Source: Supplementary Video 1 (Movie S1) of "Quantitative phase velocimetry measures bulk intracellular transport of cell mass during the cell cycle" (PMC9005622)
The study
The authors develop quantitative phase velocimetry (QPV), which compares successive label-free quantitative phase images to compute how dry mass moves inside cells. They test its accuracy on fixed cells and synthetic data, then apply it to living cells.

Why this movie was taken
It is a sample of QPV tracking in one living retinal pigment epithelial (RPE) cell, with no drug treatment described. The RPE line expresses FUCCI cell cycle markers, but no fluorescence is shown here. The image is a single-panel quantitative phase image at 120X; colour represents dry mass (no colour bar is shown; blue appears to be low and dark red high). Black dots are a computed overlay, not cell structures: they start as a uniform grid marking the centres of small image volumes, and QPV moves each dot with the motion it measures. Dots also cover the background outside the cell. Images were taken every 1 min; the printed clock runs from 1 to 30 min. Scale bar 10 µm.

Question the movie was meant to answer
How does material in different parts of the cell move over half an hour, and how does the tracked grid change with it?

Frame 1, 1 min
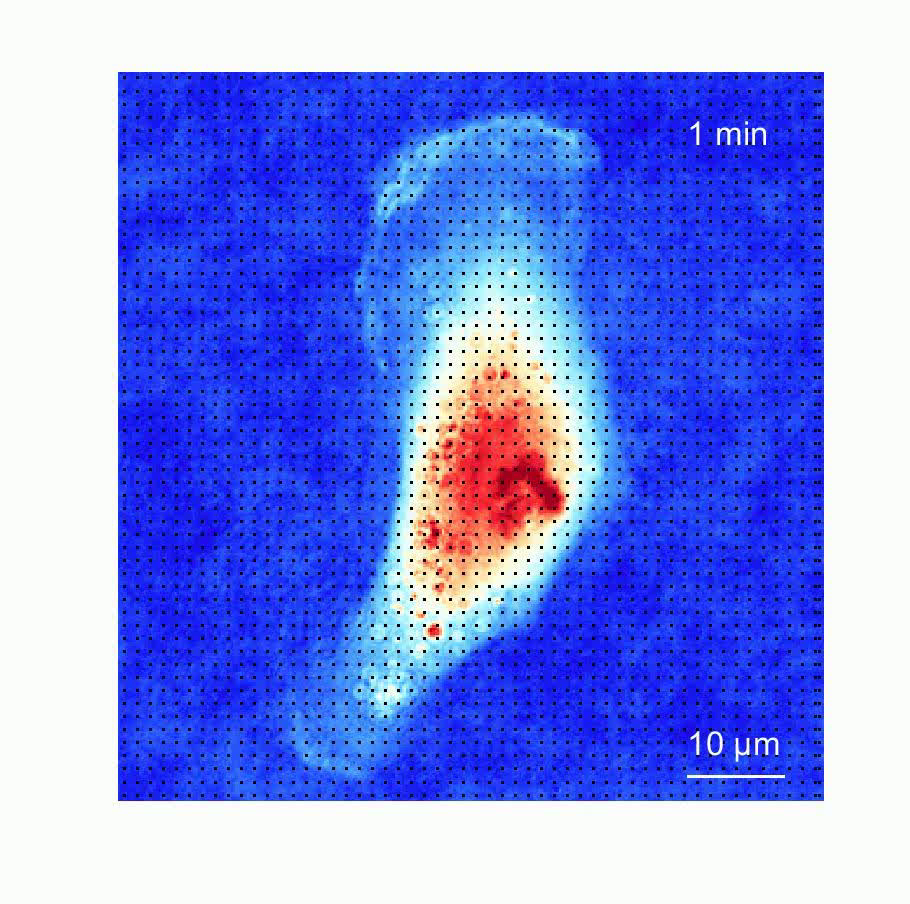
This is a single living retinal pigment epithelial cell, spread and crawling-shaped, about 70 µm long. Its contrast comes from dry mass, mostly protein, lipid and nucleic acid, summed through the cell's thickness, so a bright region may be thick, concentrated or both. In spread cells generally, actin polymerisation pushes the lamellipodium outward while actin flows rearward, myosin contracts the body and rear, and motors carry organelles along microtubules. Material in the edge, cytoplasm and nuclear region can therefore move differently, which is what the tracking will probe.

At this moment the cell looks polarised. It extends a broad, thin lamella whose curved rim holds extra mass, probably ruffles or folded membrane, while the opposite end narrows into a tail with a small, thin spread tip. That suggests a front and a rear, but one frame cannot show direction of travel. The thick body holds most of the mass and probably the nucleus; its densest, bent patch could be nucleolar material or overlapping perinuclear organelles, which this label-free image cannot separate. Dense granules along one flank and toward the tail are probably lipid droplets or lysosomes. The tracking grid is still uniform, so it marks the starting positions before any transport is recorded.

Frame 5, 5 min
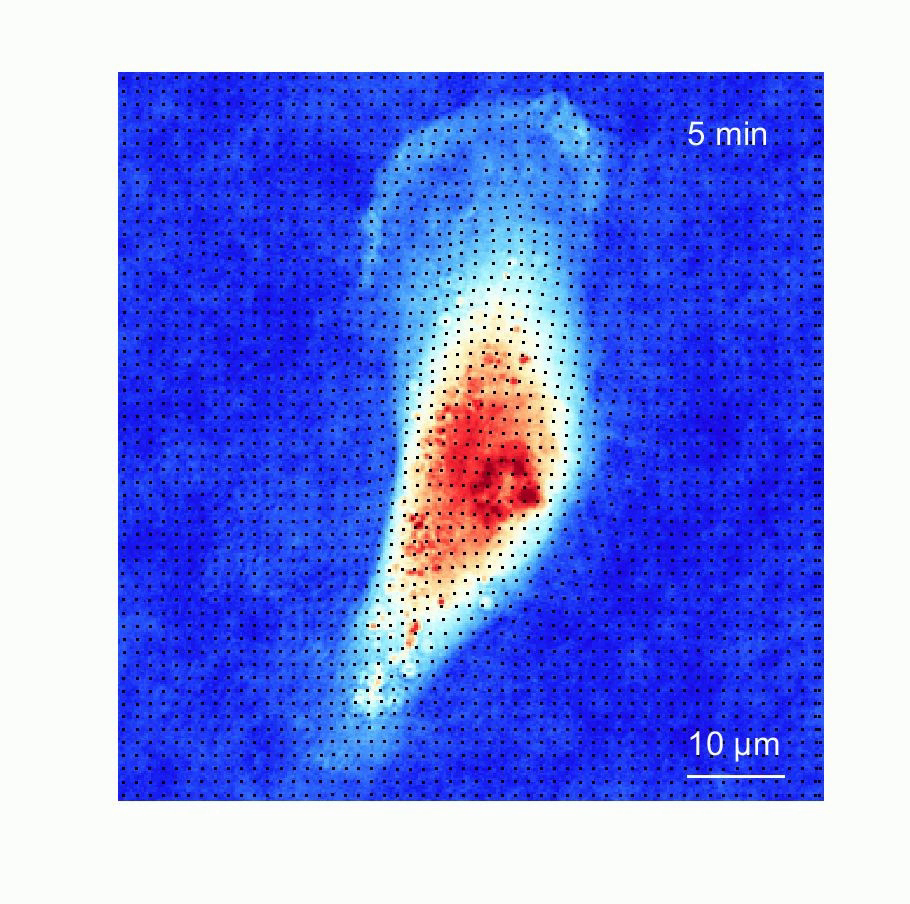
The cell is pushing its broad lamella forward while drawing in its flank and tail, which supports the earlier guess about front and rear. The leading rim advances about 2 µm in 4 min, and its mass-rich fold fades on one shoulder and builds on the other. Protrusion is therefore uneven along the edge, probably local actin assembly and ruffling. The veil beside the lamella shortens, and the tail's spread tip loses its rim and thins, consistent with weakening adhesion.

The flank opposite the granules pulls in by a few micrometres, and the body narrows. The densest patch shifts steadily about 2 µm toward the granule side, while opening from a hook into a more ring-like form, so it is also rearranging or rotating. Cortical contraction is a likely cause. The body's dots stay in fairly orderly rows, so much of this is shared displacement rather than mixing. Disordered dots outside the retreating flank probably record edge passage and background noise, not cell mass.

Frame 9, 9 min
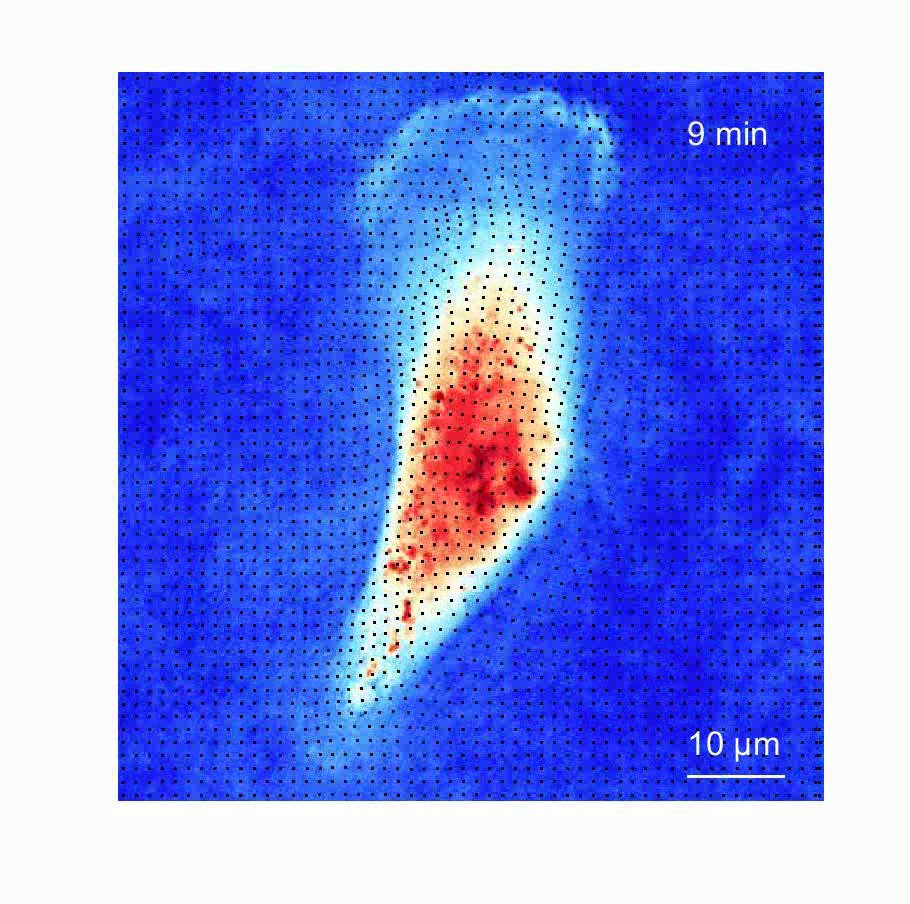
The cell now seems to be carrying its thick body forward more than it extends its edge. The dense front of the body advances by roughly 2 µm, while the foremost rim gains less than 1 µm and the lamella fans out slightly on both shoulders. The folded mass on one shoulder spreads along the rim, consistent with ruffling that shifts as actin assembly varies. The diagonal flank keeps drawing in by 1–2 µm and straightens into the tapering tail; rear and cortical actomyosin contraction probably squeezes material forward.

The densest patch moves less than before, but its connecting arch fades, leaving two main clumps. This means internal rearrangement, though not necessarily loss of mass. A dense tail granule travels about 2 µm frontward while flank granules regroup, so organelle movement or local cytoplasmic deformation adds to the shared drift. Body dots remain neighbours in bowed rows, but those at the lamella base become crowded and uneven, suggesting a velocity gradient there, although weak mass contrast makes tracking less certain.

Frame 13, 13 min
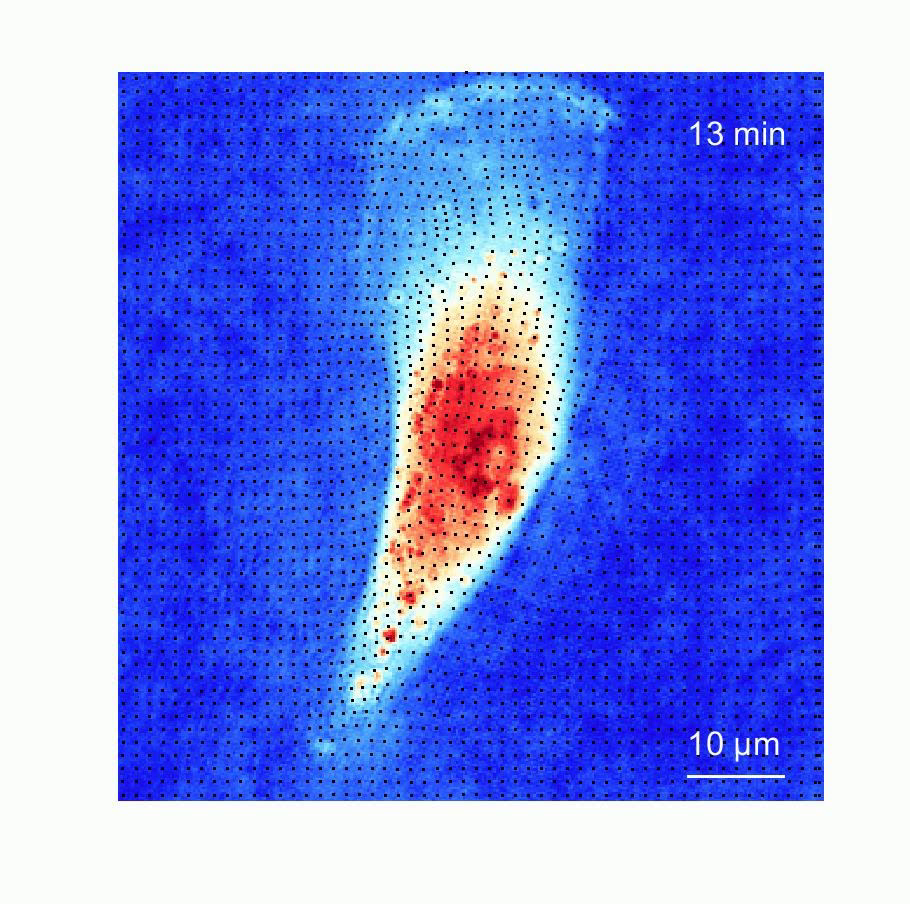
The cell keeps crawling, with the body and front rim each advancing by roughly 1 µm, while it reshapes the lamella. The lamella loses its flared shoulders: the lateral folds fade, and the sides straighten, with mass-rich rim confined mainly to the front arc. Ruffling has probably died down at the sides while actin assembly continues ahead. The lamella base gains mass over a broader slope, suggesting that cytoplasm is spreading into it.

Several small round profiles appear near the lamella base late in the interval. They could be macropinosomes formed after ruffling, but a slight focus change could also reveal existing vesicles. The flank opposite the granules retracts another 1–2 µm. Its dense clump shifts inward but does not advance, while the rounder, lower-mass gap beside it moves nearly 2 µm frontward, so the clump ends up behind the gap. The whole hook is probably turning relative to the moving body, as a rotating nucleus or a rearranging perinuclear organelle cluster could do. Tail granules move roughly 1–1.5 µm frontward while the tapered tip hardly moves, so material there is still being transported or squeezed forward against a probably adherent tip.

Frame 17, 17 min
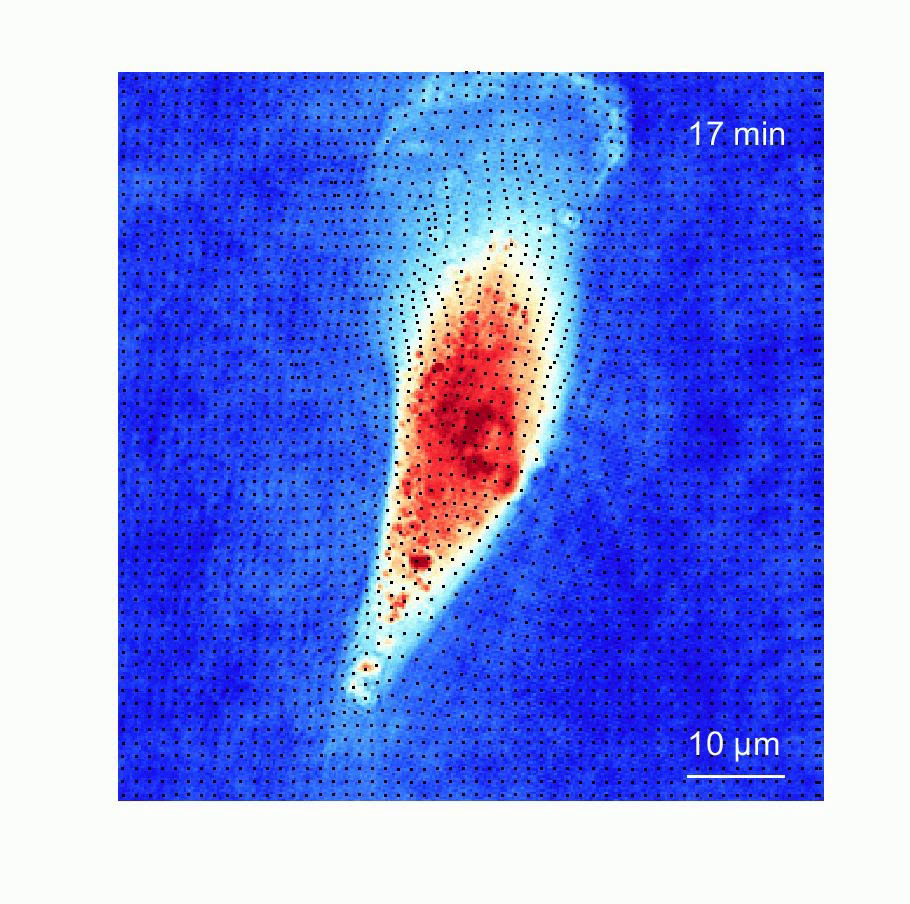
The cell is now moving its tail contents forward quickly and letting go at the rear. A dense tail granule, probably a lipid droplet or lysosome, travels almost 4 µm frontward, about 2 µm of it in the last minute. The dense perinuclear clumps advance only about 2 µm overall and barely move in that minute, so the granule outruns the body. Motor transport along microtubules could do this, though local squeezing is also possible. The body's dots stay in bowed rows, so its bulk still moves coherently.

The flank corner opposite the granules holds until about 15–16 min, then snaps inward by over 1 µm, leaving a notch; a tethered adhesion has probably released. The small mass at the thin tail tip fades, suggesting withdrawal or thinning, while the denser taper barely moves.

The front rim reaches the edge of the imaged field. One shoulder flares from about 15 min and its rim thickens and curls back, so the side ruffling that had died down has resumed there.

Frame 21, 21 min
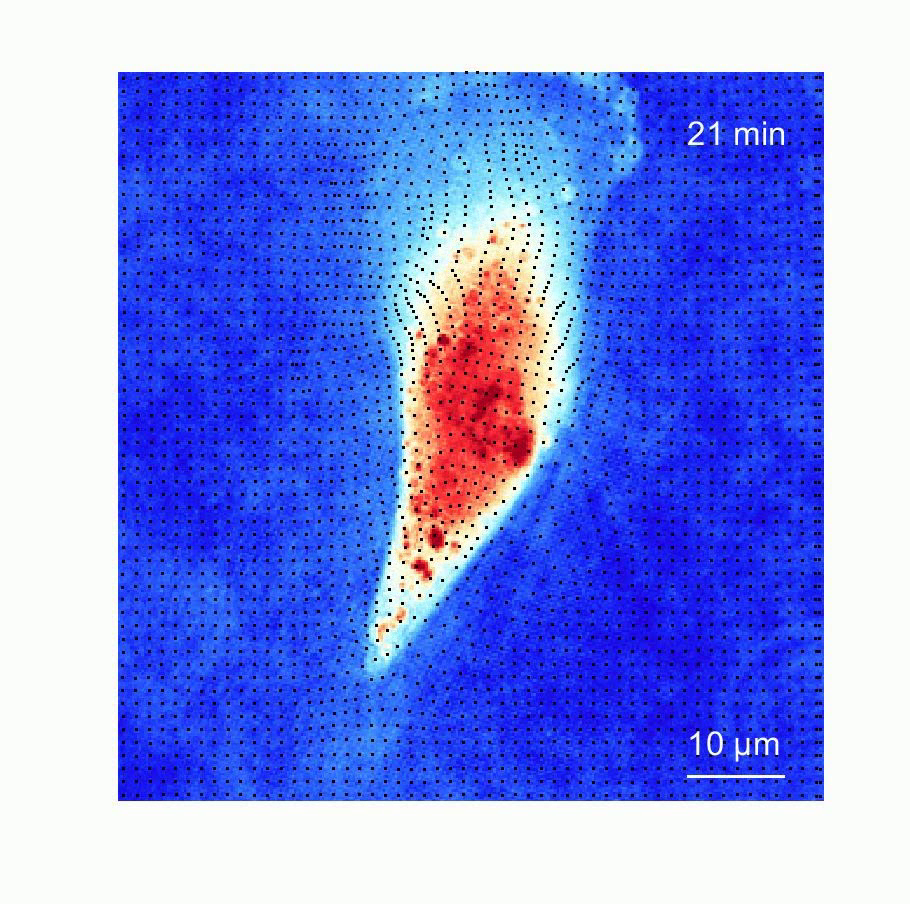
The cell is now hauling its whole rear forward, because the tail has stopped anchoring it. The tapered tip barely moves until about 19 min, then withdraws 3–4 µm in two minutes, probably as an adhesion gives way under actomyosin tension. In fibroblasts too, a narrow trailing edge retracts in irregular, abrupt steps (PMC10881163). The body and flank corner advance about 3 µm, and body dots take their largest steps between 18 and 20 min, around the release. A wider view of this cell in the companion movie shows the leading rim gaining only 1–2 µm, so the rear is already moving faster than the front. Faint strands left outside the retreating flank are probably retraction fibres still attached to the substrate.

Inside, the dense clump beside that flank becomes more compact while the other perinuclear mass breaks into smaller patches, although focus or overlap could contribute. The leading tail granule pauses until about 19 min, then moves about 3 µm with the release; the one behind travels over 4 µm and closes on it. Both are probably carried by the retracting tail.

Dots crowd into slanted files along both sides of the body's front, recording shear between the moving body and slower margins. The flared shoulder keeps spreading; the other ruffles only briefly.

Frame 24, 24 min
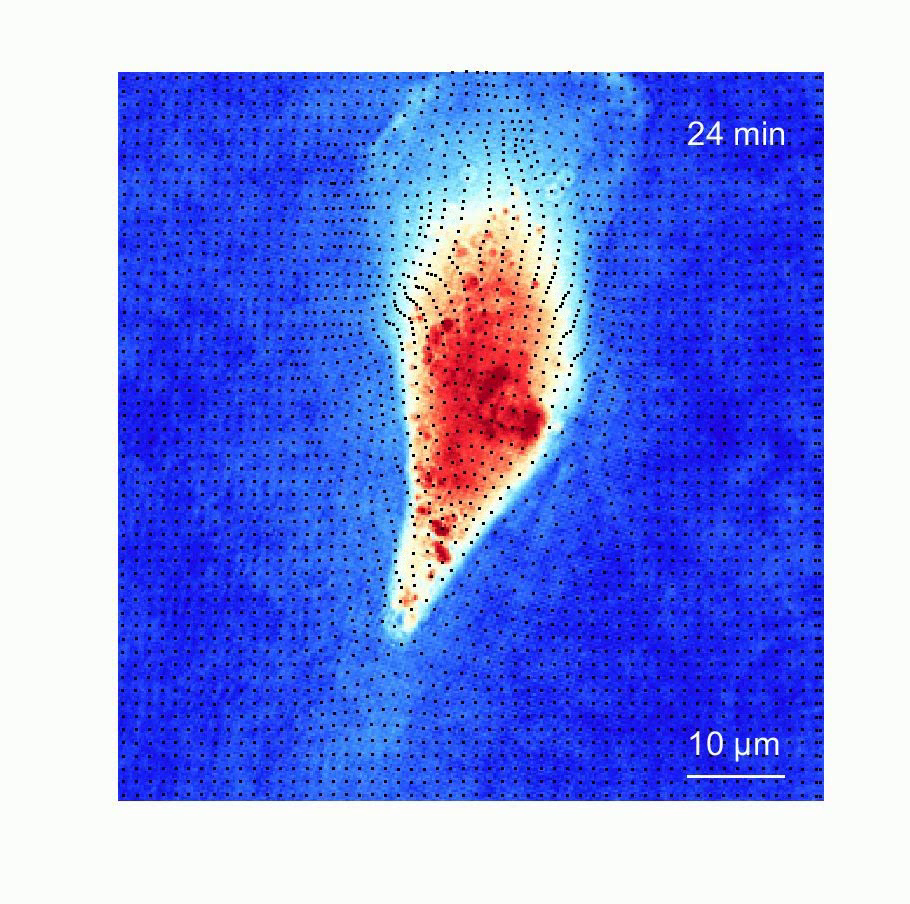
The cell is now retracting its rear faster than its body front advances, so it is shortening along its axis. The tail tip draws in roughly another 4 µm in 3 min, a steady rate of over 1 µm per minute after its release at 19–20 min. This fits lost rear adhesion and actomyosin contraction. The dense clump beside the flank moves about 2.5 µm, while the body's front gains about 1.5 µm and becomes broader and rounder, so mass is probably being pushed up behind a slower front.

The two tail granules draw together: the rear one travels about 2.5 µm, the leading one only about 1 µm, less than the body. They no longer outrun it, so compression of the tail explains this better than fast motor transport. Dots stay tightly bunched along the body's margins, so shear persists there.

In the lamella, the flared shoulder's curled rim thins after 22 min, and a sharp mass-rich rim appears on the granule-side shoulder in the last minute. The companion movie's wider view shows the flared shoulder still bearing a rim beyond this field, so both sides are probably ruffling. Ring-like profiles at the lamella base persist, probably vesicles.

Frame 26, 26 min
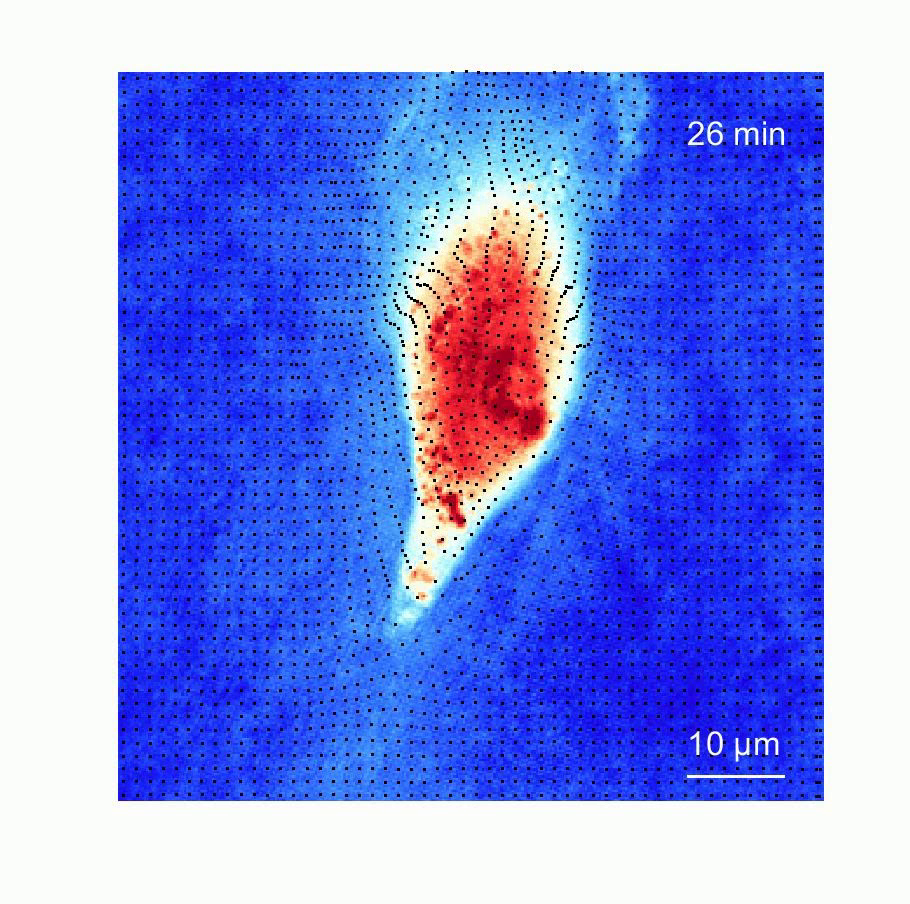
The cell is still driving mass forward from its rear, but its tail tip has slowed to roughly half its earlier rate. The tip draws in only 1–1.5 µm in 2 min while its contents move frontward about twice as far and leave it thin, so a remaining adhesion probably slows it as cytoplasm is squeezed away. The closely paired tail granules travel about 3 µm frontward, most of it in the last minute, and a smaller mass near the tip follows by about 2 µm. The diagonal flank bows inward beside them, which favours local cortical contraction.

In the body, high mass spreads frontward by 2–3 µm although the body's outer front edge gains only about 0.5 µm. The cell is probably thickening there as material piles up. The dense flank clump stays put, and the adjoining mass reforms a hook around a lower-mass gap. Dots bunch further into stepped files at the body's margins, so shear continues there.

The recently sharpened rim on the granule-side shoulder fades by 26 min, while the other shoulder's fold thickens and lengthens rearward. Ruffling is therefore again mainly on that opposite shoulder.

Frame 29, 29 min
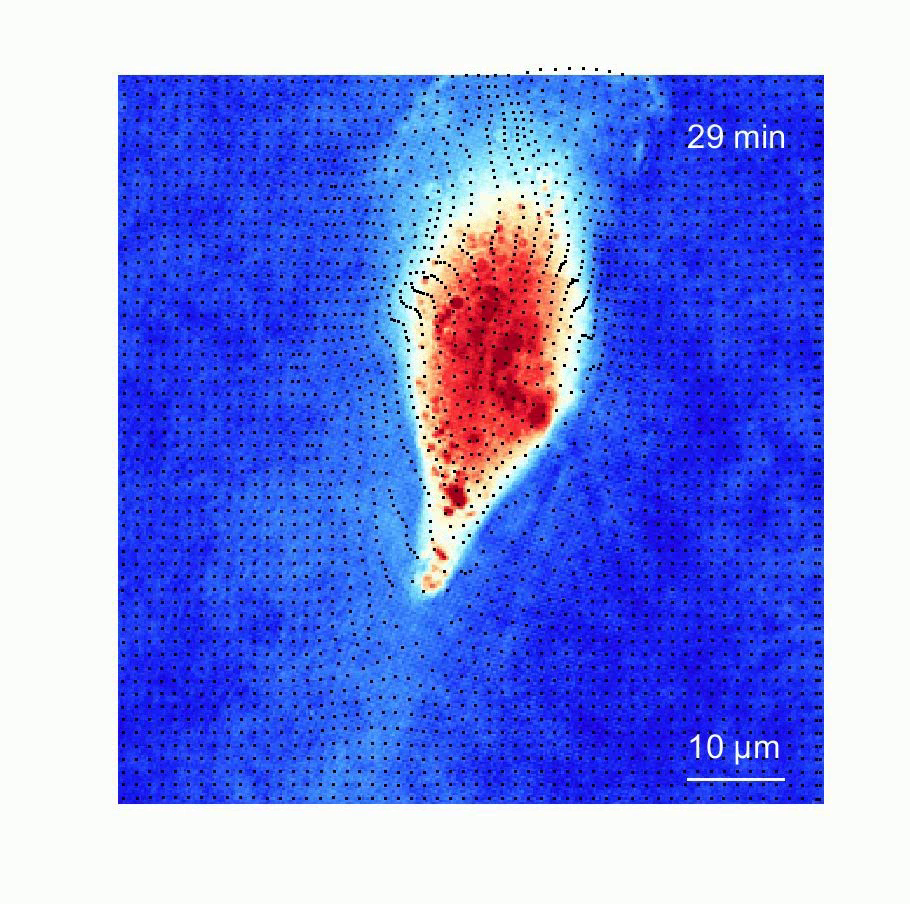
The cell draws its tail in faster again, as if the adhesion suspected of slowing the tip had only been a brief drag. The tip draws in about 4 µm in 3 min, fastest in the last minute, and goes from a thin, emptied point to a blunt end packed with granules, as expected if actomyosin contraction hauls in a released rear. The small granules near the tip travel about 3 µm while the larger pair ahead gathers into one compact cluster and moves only 1–2 µm. The tail is therefore mainly shortening and compressing its contents.

The body's front edge advances about 1 µm, and the companion movie's wider view shows the leading rim gaining about 2 µm, so the front is still crawling but more slowly than the tail. The dense flank clump advances about 1 µm, mostly in the last minute, and the adjoining hook opens into a looser chain while dense patches appear farther forward; focus or overlap may contribute. Faint strands outside the diagonal flank, probably retraction fibres, become clearer.

In the lamella, the long shoulder fold breaks up, leaving a thin rim that spreads outward and a fragment behind it, so that ruffle is probably collapsing. Dots still crowd at the body's margins.

